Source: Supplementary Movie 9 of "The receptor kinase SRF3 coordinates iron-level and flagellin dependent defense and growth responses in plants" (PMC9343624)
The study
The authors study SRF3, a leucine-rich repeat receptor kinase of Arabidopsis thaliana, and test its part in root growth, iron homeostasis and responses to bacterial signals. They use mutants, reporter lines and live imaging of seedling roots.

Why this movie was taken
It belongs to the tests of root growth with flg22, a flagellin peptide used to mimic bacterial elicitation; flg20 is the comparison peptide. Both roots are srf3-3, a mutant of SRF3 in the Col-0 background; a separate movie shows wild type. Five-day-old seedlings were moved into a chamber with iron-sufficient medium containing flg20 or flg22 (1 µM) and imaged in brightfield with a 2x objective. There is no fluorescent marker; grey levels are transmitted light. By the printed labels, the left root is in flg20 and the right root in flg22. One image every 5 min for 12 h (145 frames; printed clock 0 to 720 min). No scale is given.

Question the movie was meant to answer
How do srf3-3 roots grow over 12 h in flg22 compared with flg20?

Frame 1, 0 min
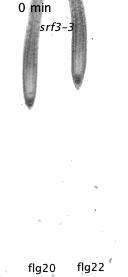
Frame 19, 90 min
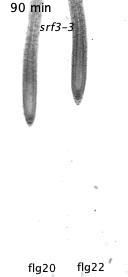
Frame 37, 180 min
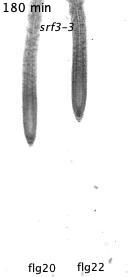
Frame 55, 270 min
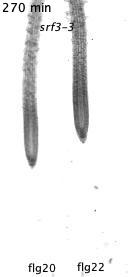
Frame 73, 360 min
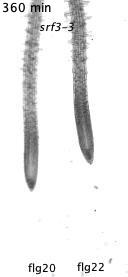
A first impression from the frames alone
Brief early growth dip in flg22 that recovers on its own, suggesting a rapid response without a sustained phase. Seen: in the first 20-40 min the flg22 tip advances at least as fast as the flg20 tip. It then eases by roughly a quarter until about 120-140 min, speeds up from about 160 min, and matches flg20 by 200-270 min. The flg20 root shows no comparable dip and recovery. Known: flg22 perception alkalinises the apoplast within minutes, which can restrain wall loosening before cell production changes. Inference: srf3-3 may still perceive flg22 and show the fast, FLS2-type brake, but fail to maintain it. SRF3 would then act on the maintenance of growth restraint rather than on perception. The notes record the wild-type flg22 root as slower in every 90 min interval, which fits a missing late phase. The alternative is ordinary settling after transfer: there is one root per peptide, no pre-treatment rate, and the differences between 20 min samples are close to reading error.

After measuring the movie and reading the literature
Early root slowdown is not specific to flg22
The one mutant root filmed in flg22 does slow and then speed up again within about three hours, but all three mutant roots filmed without flg22 do so too, so the slowdown cannot be read as a brief response to flg22.

What could not be tested comes first. There is one root per condition, no growth record before transfer, and no fls2 movie; the supplementary figure with fls2 growth curves was not opened. The cause of the slowdown is therefore inferred.

The slowdown itself is real in the one srf3-3 root in flg22. Its tip advances 4.5 px in the first 20 min, 2.8 px at 40-60 min, and 4.7 px by about 200 min. Scatter is about 0.06 px, fixed specks in that field move little, and known synthetic shifts are recovered. Mature tissue is nearly still while the apex moves, which points to elongation. The fall is larger (37%) and its low earlier (40-80 min) than the first reader thought.

It is not specific to flg22. All 3 of 3 srf3-3 roots without flg22 also slow and recover: the flg20 root shallowly, to 0.72 of its later rate; the +Fe root from 6.8 to 3.8 and back to 5.3 px per 20 min; the -Fe root from 5.6 to 3.9 and back to 5.4. Low iron is itself a treatment, so +Fe is the only untreated srf3-3 root. Wild type in flg20 drops and recovers too, although drift in its field was not checked. Wild type in flg22 dips shallowly. Both peptide-free wild-type roots (0 of 2) lack the pattern. Overall it appears in 6 of 8 roots and 3 of 4 growth movies.

The paper's means agree in part. In Fig. 6b (n = 20-25) all four curves bend near 1-1.5 h and the two srf3-3 curves lie close together to about 4 h. But the means show no obvious recovery, and Supplementary Fig. 9d-g shows no plain bend at page resolution.

The best-supported cause is adjustment after transfer to the chamber (about 70%): seedlings were imaged after transfer with no baseline. Against it stand the two wild-type roots without a dip. The flg22 root also has the deepest and earliest low of the srf3-3 roots relative to its own plateau, so a small added effect of flg22 remains possible (about 13%). The reader's proposal, a fast FLS2-type brake that srf3-3 cannot maintain, is left at about 5%. A later SRF3 paper reports an flg22-induced dip in ferrous iron over a similar time, but that is not growth and would not explain dips without flg22.

The practical point: in these movies, rates in the first three hours should not be read as peptide responses without medium-alone roots.

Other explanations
1. Transfer adjustment plus a small extra flg22 slowing: about 13%. For: deepest and earliest low. Against: one root per peptide; starting rates differ; no separation of srf3-3 curves in Fig. 6b. Not excluded.

2. Ordinary variation in growth rate unrelated to transfer: about 10%. For: 2 of 8 roots lack the dip and timings differ (45 to 105 min among srf3-3). Against: early bend shared by group curves.

3. A rapid flg22 brake that srf3-3 perceives but does not maintain (first reader): about 5%. Against: 3 of 3 srf3-3 roots without flg22 dip; the single WT flg22 root, which should show the fast phase, dips only shallowly (after drift correction about 3.7, to 3.2, to 3.9 px per 20 min). Tests missing: fls2 and fls2 srf3 roots, peptide added from a steady baseline.

4. Tracking, drift or slipping artefact: about 2% for the main movie. Elsewhere drift control is incomplete: specks cover the left field of Movie 2 and the right field of Movie 8, not WT flg20; in srf3-3 -Fe only the nearly still mature tissue serves as a control. Movie 8 drifts about -0.9 px in its first 20 min.

A stronger settling swing in srf3-3 than WT (4 of 4 against a mixed 2 of 4) is a variant of the main explanation; untested at these numbers.

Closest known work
PMC9343624 (source; opened): nearest. Same: the movies' own experiment, with a shared early bend across genotypes and peptides in Fig. 6b. Differs: no rate analysis; dip not discussed. Left as new: only the per-root rate measurement, which removes the flg22 reading.
PMC13666039 (opened by keyword): later SRF3 paper. Transient flg22-induced ferrous iron fall from 10 min, continuing to 60 min, back by 120 min, and 12 h growth curves of srf3-3 in mock, -Fe and flg22. Similar timing; differs in that it is iron, and the returned passages report no transient growth dip. Its figures were not viewed.
PMC5626561 and PMC7663391 (search results only, not opened): root growth under flg22/AtPep1, and Pep1 with proton fluxes.
Searches on growth after transfer gave no direct match.

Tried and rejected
- Tip edge at three thresholds: same shape, quarter-pixel steps.
- Edge tracking failed on the pale srf3-3 -Fe root; patch correlation worked (lowest correlation 0.961).
- Patch profiles along the root: some false matches on repeating texture (for example 6.7, 8.7, -1.7 px), so used only to show nearly still mature tissue behind the moving apex. Output was cut off before WT flg20.
- Figure files could not be reached by script; that check gave no output.
- Pixel rates were not compared between movies, as scales are unknown; ratios within a root were used.
- My first count of 4 of 4 growth movies was wrong: Movie 1 shows no matching dip, so it is 3 of 4.

